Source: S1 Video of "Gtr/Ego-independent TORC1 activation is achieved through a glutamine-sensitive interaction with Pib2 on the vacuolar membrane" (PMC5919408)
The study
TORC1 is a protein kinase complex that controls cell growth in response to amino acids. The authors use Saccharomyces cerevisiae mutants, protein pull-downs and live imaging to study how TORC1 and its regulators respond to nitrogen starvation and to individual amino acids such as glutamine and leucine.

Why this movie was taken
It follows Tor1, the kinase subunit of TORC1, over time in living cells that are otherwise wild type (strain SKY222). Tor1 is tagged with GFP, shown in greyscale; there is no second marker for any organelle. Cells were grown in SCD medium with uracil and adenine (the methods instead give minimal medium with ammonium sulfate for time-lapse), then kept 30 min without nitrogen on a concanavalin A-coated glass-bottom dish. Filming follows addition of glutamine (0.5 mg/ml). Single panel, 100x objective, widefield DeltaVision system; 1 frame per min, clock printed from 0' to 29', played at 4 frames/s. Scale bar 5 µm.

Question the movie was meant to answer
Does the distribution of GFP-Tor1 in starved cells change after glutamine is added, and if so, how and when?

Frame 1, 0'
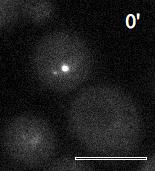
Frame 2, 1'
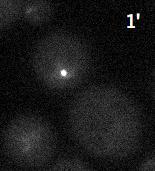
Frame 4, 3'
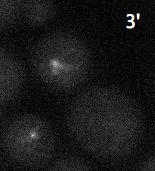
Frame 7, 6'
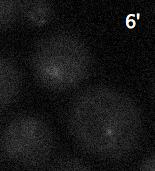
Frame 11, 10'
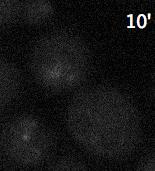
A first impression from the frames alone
Early Tor1 punctum lies inside the outline of the later ring, not on its rim. Laid over the ring of 14' and 18', which is about 1 µm in radius, every sharp early punctum falls within roughly half a micrometre of the ring centre. A perivacuolar body cut through the vacuole equator should lie on the rim, as the weaker foci at 17'-21' do. Three readings are possible: the body sat on the upper or lower cap of the vacuole while the focal plane was near that cap; the cluster was inside the vacuole lumen, as in microautophagic uptake; or the vacuole moved or reshaped later. The cap reading weakens the cluster-to-rim story, because a later move of focus to the equator would hide the body and reveal a rim that was already there. The notes did not compare these positions. Offsets are estimated by eye, and the vacuole could have moved within the cell.

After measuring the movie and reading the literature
Early Tor1 spot projects inside later vacuole ring
In one starved yeast cell, the bright Tor1 cluster seen in the first minutes after glutamine lies over the middle of a ring that appears later; in a single flat image this may mean only that the cluster sat above or below a small vacuole, or that the vacuole moved, and the movie cannot tell which.

No z-stack, vacuole marker or second movie exists, so the cause of what follows is untested and the count is one cell.

When yeast is starved of nitrogen, Tor1 gathers into a bright body by the vacuole; with glutamine it spreads back over the vacuole membrane. The first reader noticed that the early body does not fall where the later membrane ring runs, but inside it. Measurement confirms this for 6 of 6 named sharp frames of the single body. After correcting drift and fitting the ring in eight late frames (radius 0.93 µm), puncta at 0'-5' lie 0.08-0.30 µm from its centre and the one at 8' lies 0.51 µm away; 4 of 5 late foci lie on that ring, and 5 of 5 on the ring of their own frame. Jitter among well-fitted rings would rarely produce this (3.6% of rim points below 0.6 R, none below 0.4 R).

The fifth late focus is a warning. At 17' it looks interior on the pooled ring but is on the rim of its own, displaced ring. Weak fits at 12' and 17' put the vacuole about 0.6 µm away, nearly what some early puncta need to reach the edge. A moved or lobed vacuole is therefore a serious rival (about 35%).

The slightly better reading (about 50%) is a body above or below the vacuole's equator. The vacuole region looks hollow in 15 of 16 late frames and not in 13 of 14 earlier ones, and at 11'-13' it is evenly filled. Bodies also vanish and return within minutes. But at 6', 9' and 10' the filling is peaked like out-of-focus light from the body, so the early filling proves little.

The reader also worried that a focus change merely unmasked an existing rim. Refocusing of the whole field is not supported: the neighbour's edge did not change and spot brightness is not shared over the movie. Local tilt or movement remains possible. Rings added artificially to early frames were detected by the hollow test in only 9 of 14 frames even at full late strength, so an early rim that was weak or out of focus cannot be excluded. The movie alone is weak proof that material moved from body to rim.

Uptake into the lumen is unlikely but not directly tested. The paper's two-colour stills put starved bodies at the vacuole edge, as do related studies. The paper reports the body-to-membrane change without discussing position in the passages read. The offset is real, but is most simply a limit of viewing a moving, roughly spherical organelle in one plane.

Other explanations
1. Vacuole elsewhere, or lobed, at 0'-8', with the body on its edge (about 35%).
FOR: good ring centres differ by up to 0.46 µm and weak fits at 12' and 17' by about 0.6 µm; a left-hand lobe shows at 18'-21'. 8', 3' and 7' need a shift of only 0.40-0.44 µm.
AGAINST: 0'-5' need 0.63-0.85 µm. A search of up to 20 px around found no ring above the neighbour null (2.8) at 0'-12', but that search is weak in frames with a bright body (see 3).

2. Inside the lumen, e.g. microautophagy (about 7%).
FOR: interior projection; fading cluster.
AGAINST: later foci are on the rim (5 of 5 own rings); in Fig 4B the bright starved GFP-Tor1 puncta sit at vacuole edges. No direct test: luminal GFP was not measured. Total cell signal falls about 35% by 8', including bleaching, which neither supports nor excludes uptake.

3. Focus moved from cap to equator, unmasking a rim already there (included in the 50% if local).
Field-wide refocus is not supported: the lower-right cell's edge is unchanged (4.9 to 5.0 px, p=0.84; radius 31.8 to 32.2, p=0.64), and spot brightness is uncorrelated among cells over the movie (|r| at most 0.17), although after 9' the central cell correlates at 0.34 and 0.43 with two others.
Was a rim already present? Injected rings: the fixed-position line filter rises from 2-7 to 15-20, but the stricter hollow-ring score detects an 18-level ring in only 9 of 14 early frames (not 0', 1', 3', 4', 7'), and a 12-level ring clearly in only 5', 6', 11' and 13'. A weaker rim, or one out of focus, cannot be excluded.

4. Registration error (about 3%): unregistered distances agree.

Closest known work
Nearest: PMC5919408 (source, opened): same strain and treatment, puncta to membrane. What remains is only the projected position of one body in one cell, which is a limit on the movie rather than new biology.
PMC4686425 (opened): Kog1 body near the vacuole edge in 3D images with Vph1-mCherry, also (slowly) in nitrogen starvation, reversible on glucose repletion; there Tor1 itself stayed on the vacuole membrane or cytoplasm in glucose starvation.
PMC10023571 (opened): TORC1 dispersed on the vacuole surface versus TOROID condensate; maximum projections of z-stacks 0.5 µm apart; glucose and EGOC rather than glutamine.
PMC11893502 (opened): Tor1 puncta as signalling endosomes, 'always adjacent to vacuoles'; different conditions.
PMC9584352 (opened): TORC1 and Pib2 on vacuole membrane and perivacuolar puncta.
PMC6744375 (opened): TORC1 restrains microautophagy through Vps27; passages read do not show Tor1 in the lumen.
PMC12234008 (opened): signalling, in the passages read. PMC8448839, PMC7542719 (opened, no match).
None found reports starvation-induced Tor1 puncta in the lumen; the search covers openly licensed papers only.

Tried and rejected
- First ring search locked onto halos around bright puncta; replaced by a parametric fit at 12'-29'. Fits at 12', 13', 15'-17', 22', 23', 26', 27' and 29' were weak, hit bounds or were not chosen, and are not in the pooled ring; two of these (12', 17') are far from it.
- Searching early frames with a line filter gave scores of 7-14, overlapping real late rings (8-14), so the early vacuole could not be located.
- Hollow-ring search: none above the neighbour null (1.4-2.8) at 0'-12', but found at 14', 16', 18', 20', 21' (5-8). It missed 15' (-1.0) and 23' was 1.8, and injection shows it is blind in 0', 1', 3', 4' and 7'.
- Early filling as proof of a cap: weakened by the peaked profiles at 6', 9' and 10'.
- Field-wide focus change: not supported.
- Bleaching halves cell brightness by 29' but cannot move a punctum.

